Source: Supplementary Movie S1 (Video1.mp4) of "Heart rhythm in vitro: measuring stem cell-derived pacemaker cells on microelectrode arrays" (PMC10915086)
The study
The authors make cardiac pacemaker cells from mouse embryonic stem cells (TBX3 programming plus αMhc-promoter antibiotic selection), dissociate the resulting clusters, seed them on Matrigel-coated 60-electrode microelectrode arrays (MEAs), and record extracellular field potentials at 37°C, at rest and with drugs.

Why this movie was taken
It accompanies the description of cell layers cultured for up to 10 days on the MEA. No drug is mentioned. Two sections follow one another: first a bright-field view of the cells on the array, with no fluorescent marker; then a colour map of field potential across the electrode grid (colour bar from blue, low, to red, high; caption gives µV, bar ends print as 0 mV). The map section has a millisecond counter (509 ms in the last frame) and is shown at a reduced frame rate. Culture day, embryoid body method, bright-field timing and scale are not stated for this movie.

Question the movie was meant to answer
Do the cells on the array move, and how does field potential vary across the electrodes over time?

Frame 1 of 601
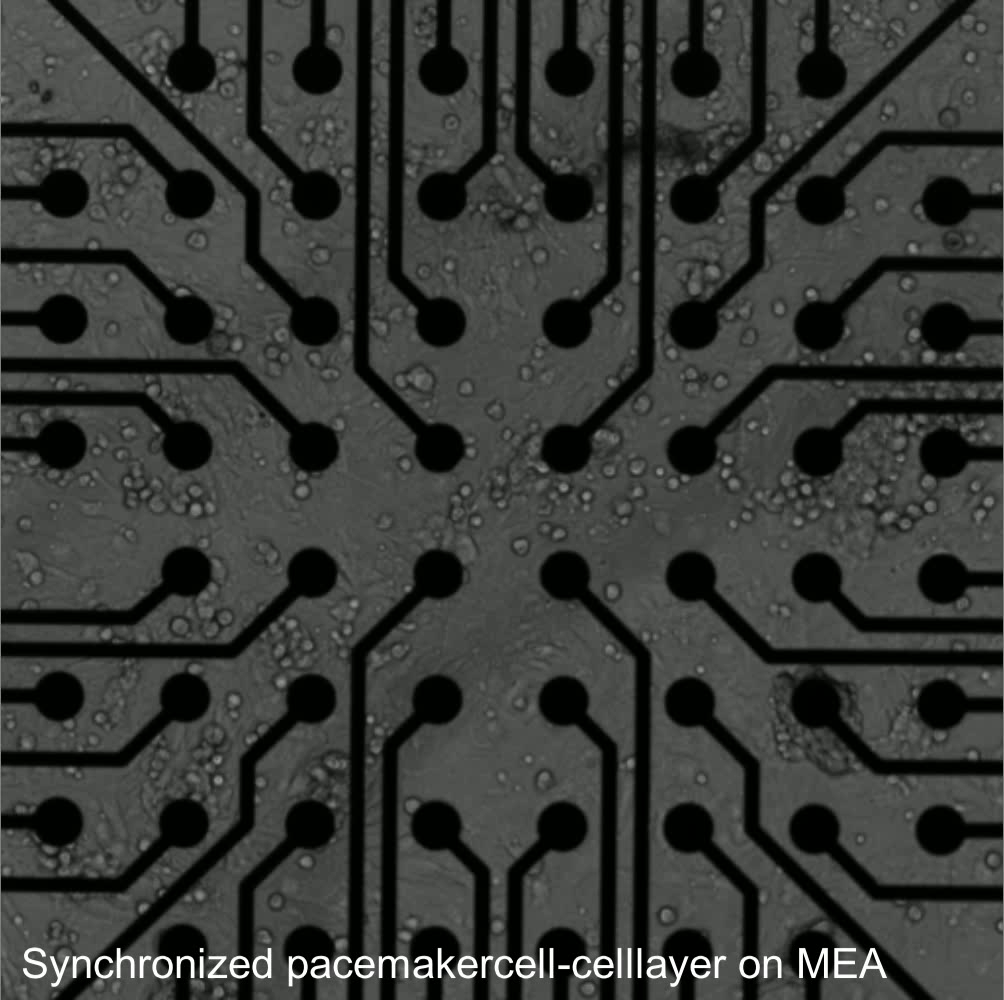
These cells are mouse embryonic stem cell derivatives pushed toward a sinus-node-like fate by TBX3 and enriched by αMhc-promoter selection, then dissociated and reseeded on Matrigel over an electrode grid. In pacemaker cells generally, the HCN "funny" current and rhythmic calcium release from the sarcoplasmic reticulum, extruded through the sodium-calcium exchanger, depolarise the membrane between beats until calcium channels fire an action potential. Gap junctions let neighbours pull each other into a common rhythm, and the calcium that enters also drives a small contraction. The electrodes sense the extracellular voltage produced as membrane currents flow in nearby cells, so the experiment asks whether motion and field potential reveal a coupled, spontaneously active layer.

Here the cells have reattached as a thin, uneven layer: flattened, elongated outlines and fine fibre-like texture fill much of the space between electrodes, giving current a plausible path across the array. Many rounded cells, single or in clumps, lie on or among them; they may be loosely attached, poorly spread or dying, which bright field cannot separate. A dense aggregate surrounds one electrode, probably an undissociated or regrouped cluster. The caption calls the layer synchronised, but one still frame shows neither beating nor coupling, and without a marker, pacemaker identity rests on the preparation.

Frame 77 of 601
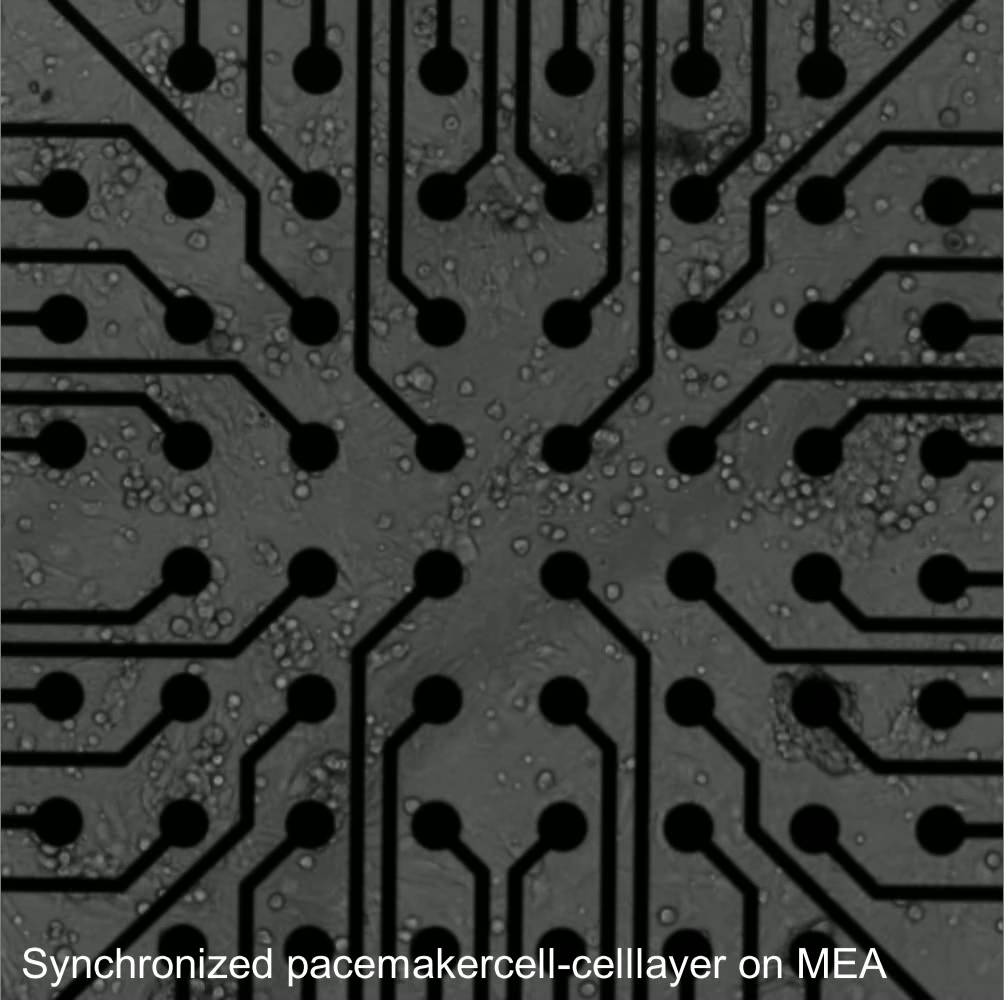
The layer is beating. Between frames 1 and 77 many cells across the array rock back and forth in a regular rhythm, about 14 times, while the electrodes stay still. Each excursion is small, roughly a tenth to a fifth of a rounded cell's width, and cells move in different directions, so stage vibration or flicker cannot explain it. The likely cause is that calcium enters with each action potential, myofilaments pull, and the cell springs back when calcium falls. Frames 1 and 77 happen to fall at the same point of the cycle, so comparing only those two hides the beat.

The rounded cells show the motion best because their edges are sharp. Some may contract themselves; others may be passive riders tugged by spread cells beneath them, which bright field cannot separate. Either way they are tethered to contracting cells rather than floating free. No cell visibly detaches or migrates. Repeated motion shows working excitation-contraction coupling, but not pacemaker identity.

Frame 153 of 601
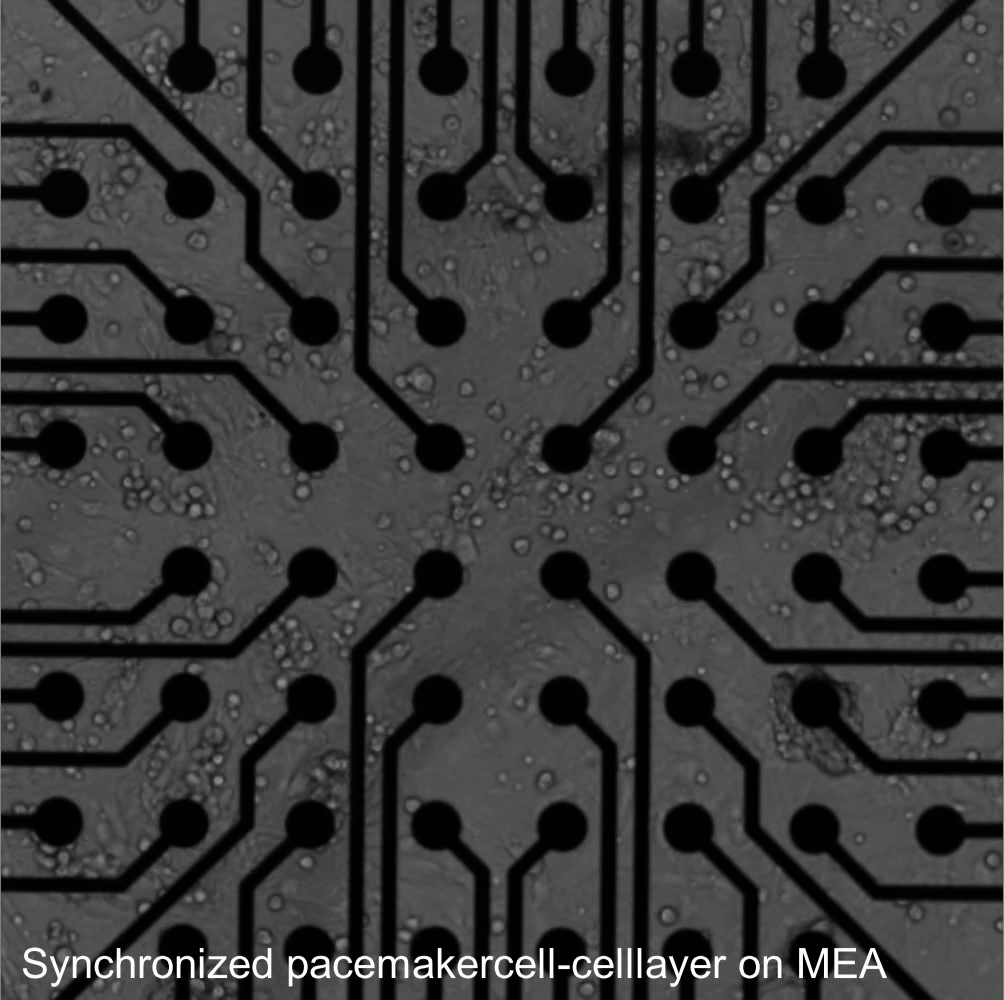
The layer keeps beating with the same small, reversible excursions, about 14 more between frames 77 and 153, and with no loss of strength. The crowded rounded cells move most. The dense aggregate around one electrode barely moves: most of it shifts about a tenth as far as the crowded cells do, with somewhat more at a few points. Its cells may be dead or non-contractile, may be beating too weakly to deform a compact mass, or may be pulling against one another; bright field cannot choose among these.

Each cell returns to its place after every beat, so attachment is stable even though the layer is active. Such small, repeated displacements keep each cell at almost the same distance from its electrode. Rapid differences in field potential should therefore mainly report membrane currents, although movement over an electrode could add a slow artefact.

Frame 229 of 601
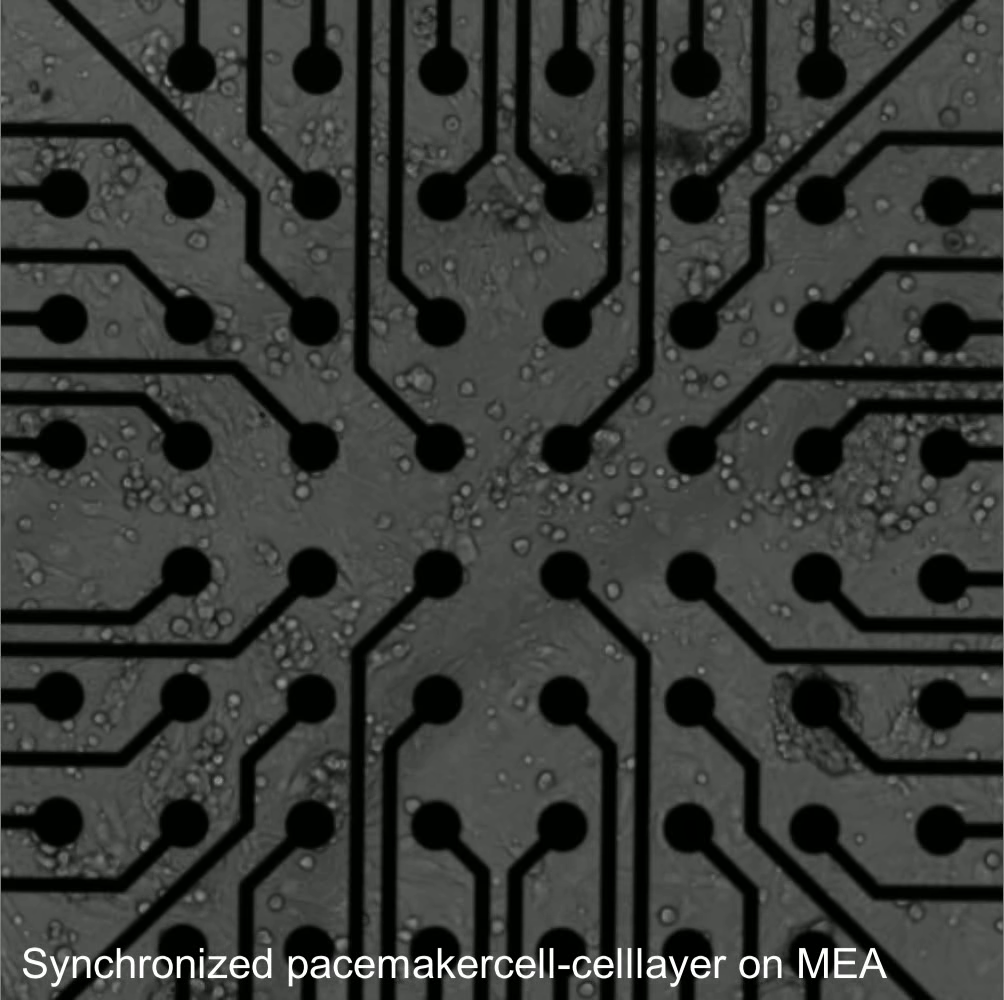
Beating continues at a steady rhythm, about 14 cycles between frames 153 and 229, and cell groups on all sides of the array take part. Most moving cells reach their extremes in the same frames, as far as this sampling resolves, even though each is pulled along its own direction. Scattered cells that kept independent clocks would drift out of step over so many beats. Their shared timing therefore points to a common electrical trigger, most simply current passing through gap junctions.

Mechanical pull through the matrix could also help neighbours move together, but it is a less likely explanation for groups separated by sparsely covered areas. The motion supports the caption's claim of a synchronised layer. It cannot show where each beat starts or in what order cells fire, because electrical spread across such a small area would probably take less time than one bright-field frame.

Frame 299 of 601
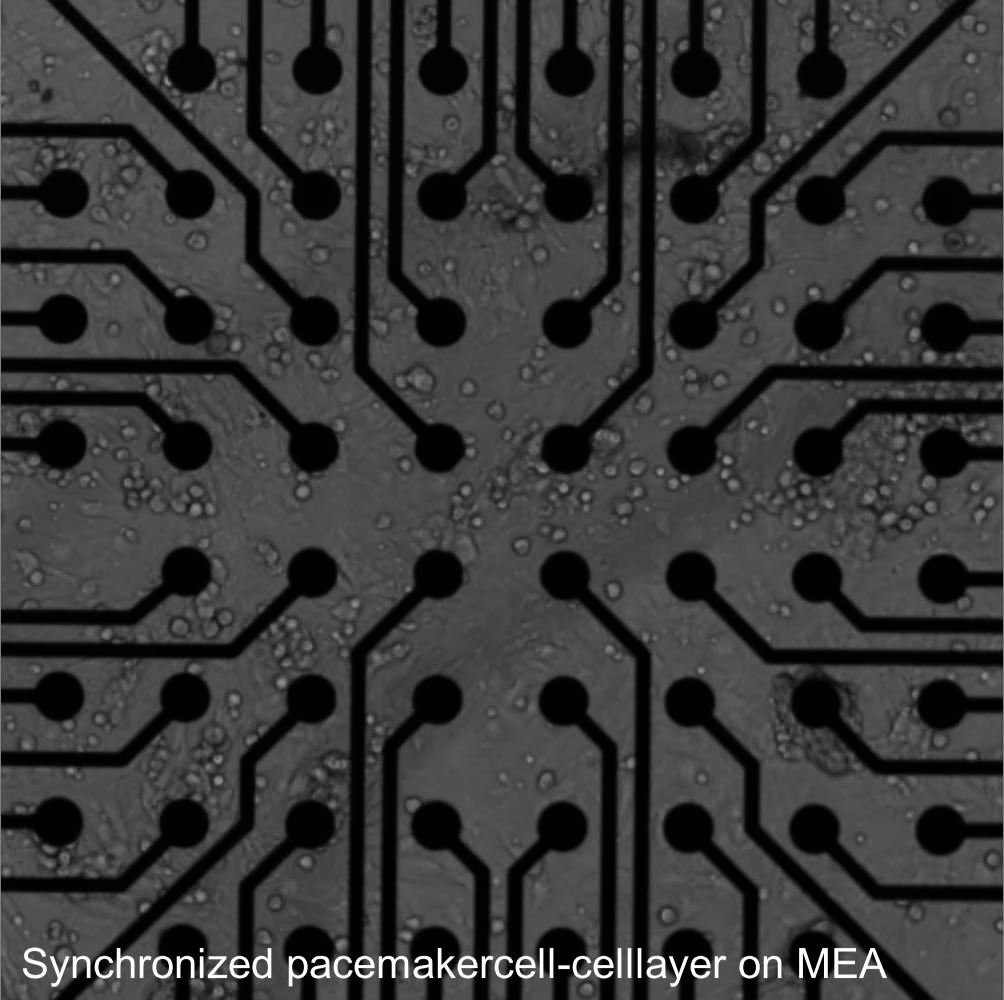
The layer goes on beating at almost unchanged rate and strength, about 13 cycles between frames 229 and 299, while its cells keep their neighbours. Net displacement of most beating cells over the whole bright-field view is only a small fraction of the beat itself. The motion is therefore cyclic contraction and relaxation, not migration or progressive shortening.

The fixed, patchy arrangement also suggests what to expect electrically. An electrode senses mainly the membrane currents of cells lying on or close to it, and signal size depends on how many cells fire together there and how tightly they seal against the metal. Cells are crowded around some electrodes and sparse near others, so field potential amplitude could differ between sites even if all the cells share one rhythm. Timing across electrodes would therefore be a better test of coupling than amplitude. The opaque electrodes also hide the cells directly over them, so local cell density can be judged only from their surroundings.

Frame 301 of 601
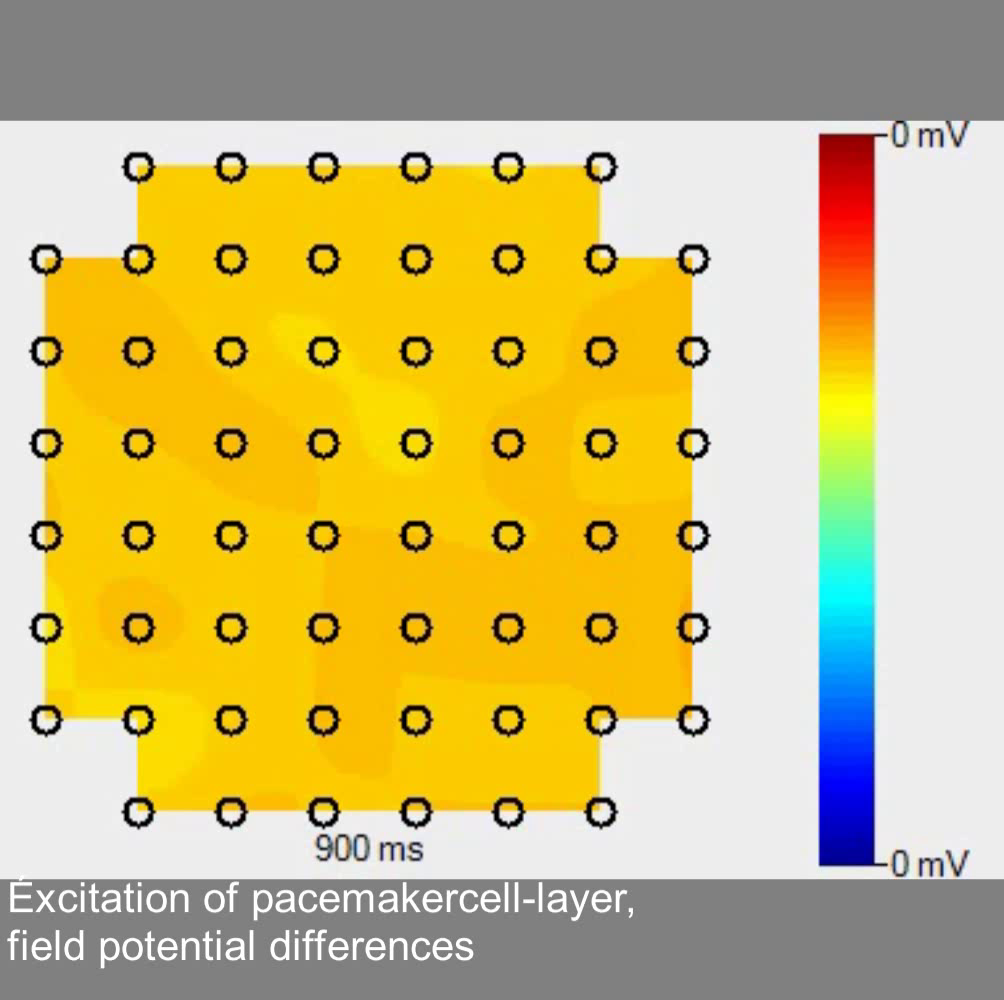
The layer appears electrically quiet at this moment, with no strong source or sink of current anywhere on the grid. The view has switched from cell shape to field potential, and at 900 ms on the map's counter nearly all electrodes sit within a narrow band in the upper-middle part of the scale. The weak patches differ by only a small fraction of that scale, so electrode offset, noise and smoothing between electrodes could explain them as well as local current.

This would fit the interval between beats. Pacemaker cells keep depolarising slowly then, but field potentials follow mainly fast membrane current, so slow drift leaves little trace. When cells fire, inward current usually makes the nearby electrode swing negative, and this near-uniform level leaves most of the scale below it for such a swing. Uniformity at rest is not synchrony: silent or uncoupled cells could look the same. The scale's rounded labels prevent reading an absolute voltage.

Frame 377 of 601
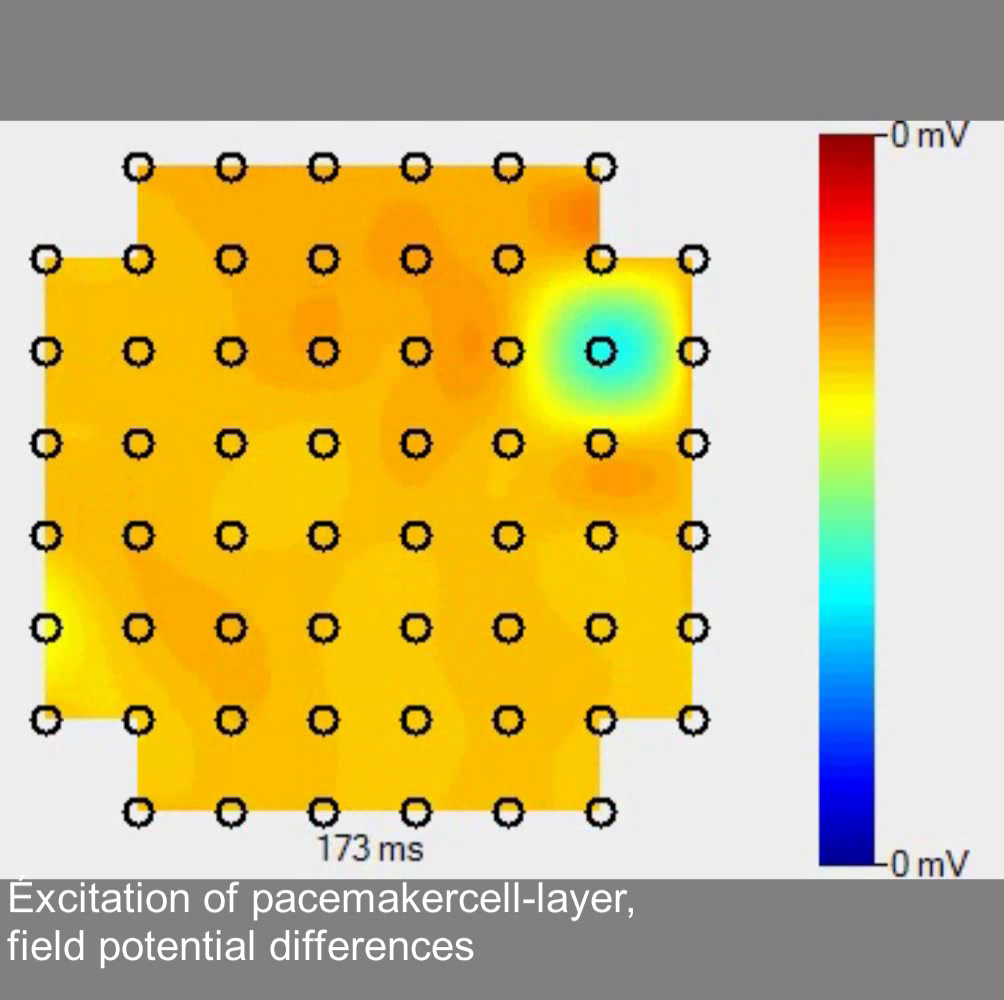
The layer fires as a wave in this interval. It is quiet from 62 to 143 ms. At 146 ms several electrodes along one edge turn negative while cells one step inward turn strongly positive. By 149 ms the deepest negativity lies near the opposite side, again with positive sites ahead of it, and by 152 ms it reaches the far corner and fades. That pattern fits local-circuit conduction: cells at the front draw inward current, while cells ahead, not yet fired, supply outward current through gap junctions. The front crosses the grid in about 6 ms, roughly one electrode spacing per millisecond, and each electrode's sharp deflection lasts only a few milliseconds.

One site near the entry edge then behaves differently. From about 167 ms, some 20 ms after the wave passed, it swings negative alone and is strongly negative at 173 ms. A site on the opposite edge is already negative at 62 ms and fades over more than 100 ms. Both are slow for an action-potential upstroke; a lingering local current, cell movement over the electrode or electrode drift could cause them.

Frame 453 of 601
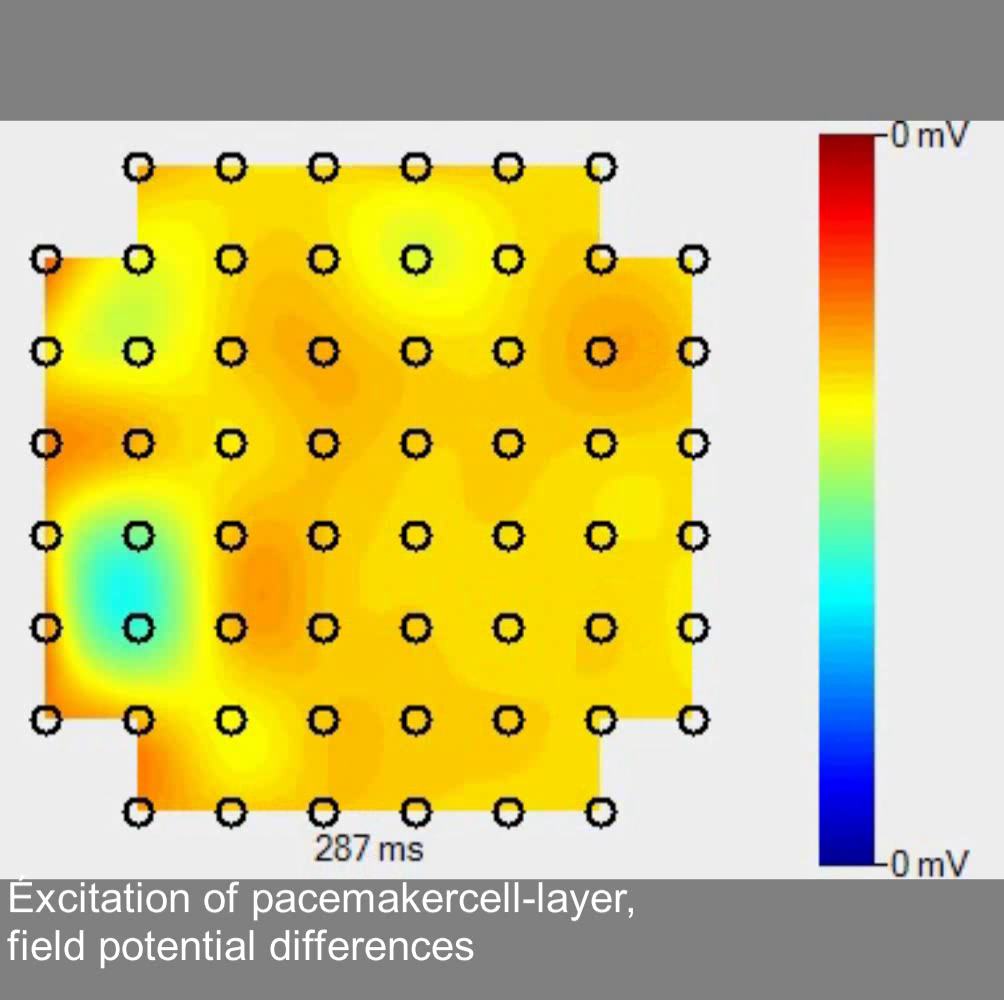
A second wave of excitation is now finishing its crossing of the layer. After a quiet interval, the same entry corner turns positive at 281 ms, as expected when cells there still supply current to an approaching front. At 284 ms a band of negativity spans much of the array, with strong positivity just ahead of it. By 287 ms the deepest negativity sits at two adjacent electrodes near the opposite edge. The several separate negative sites are therefore parts of one moving front seen through patchy cells, not independent groups. Its direction matches the previous wave, and it follows about 137 ms later, equivalent to roughly 440 beats per minute. A repeated entry side suggests a stable leading region at or beyond that edge.

The lone slow site ran its own course meanwhile. It was deepest near 185 ms, about half recovered by 212 ms and near baseline by about 245 ms, and no neighbour followed. A swing lasting some 75 ms without spread is not how the propagating beat looks here, so it says little about coupling.

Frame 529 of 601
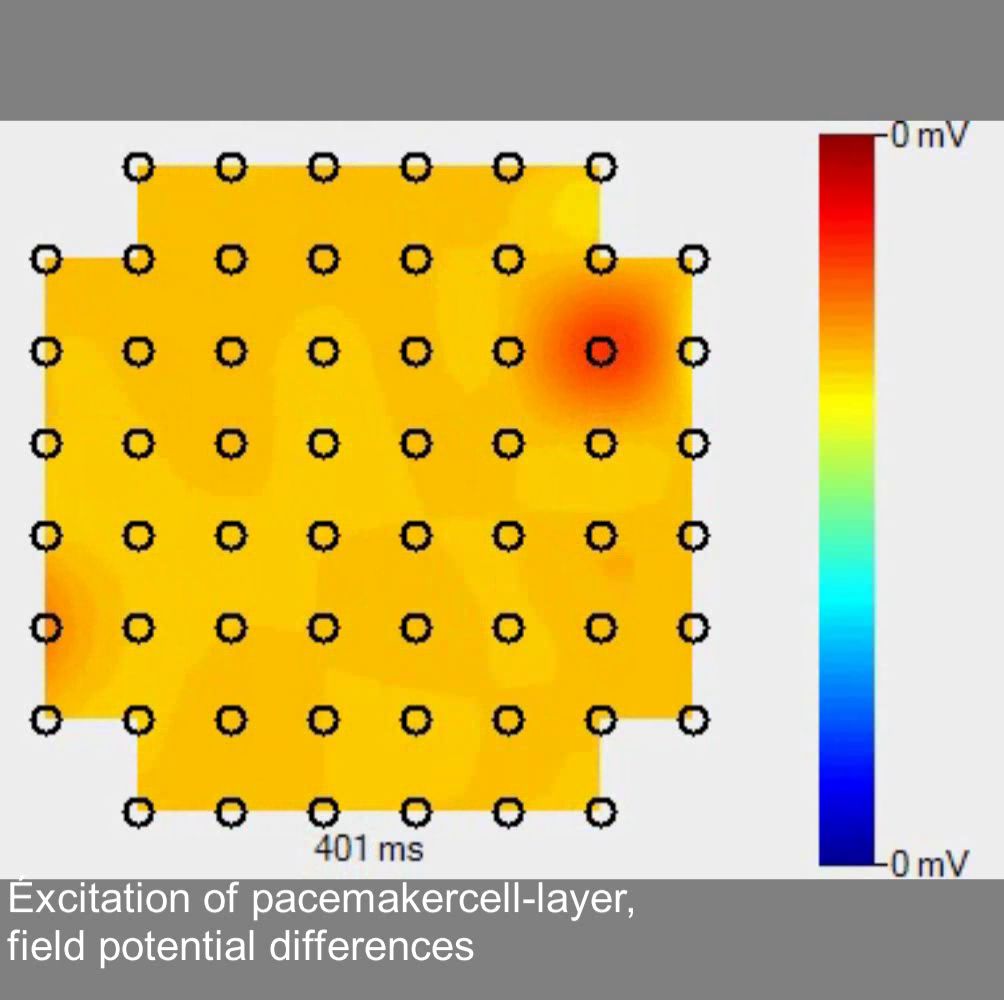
The layer has completed its second beat and stays quiet between waves. Most negativity is gone by 290 ms, so the fast inward current lasted only a few milliseconds at each place, probably because the channels inactivate. A weak positive patch near the far edge follows at 293–299 ms and fades soon after. A similar patch appeared at the same place after the first wave, so it is probably return or repolarising current tied to the beat. Nothing else spreads through 401 ms.

The lone site near the entry edge drifts the other way. It climbs gradually from about 290 ms, is most positive around 383–395 ms and is slightly weaker by 401 ms. Its deep negative swing, which began about 20 ms after the first wave, does not recur after the second. A response locked to each action potential should repeat, so a drifting or poorly sealed electrode is now likelier than local repolarisation, although an unshared, variable local current cannot be excluded.

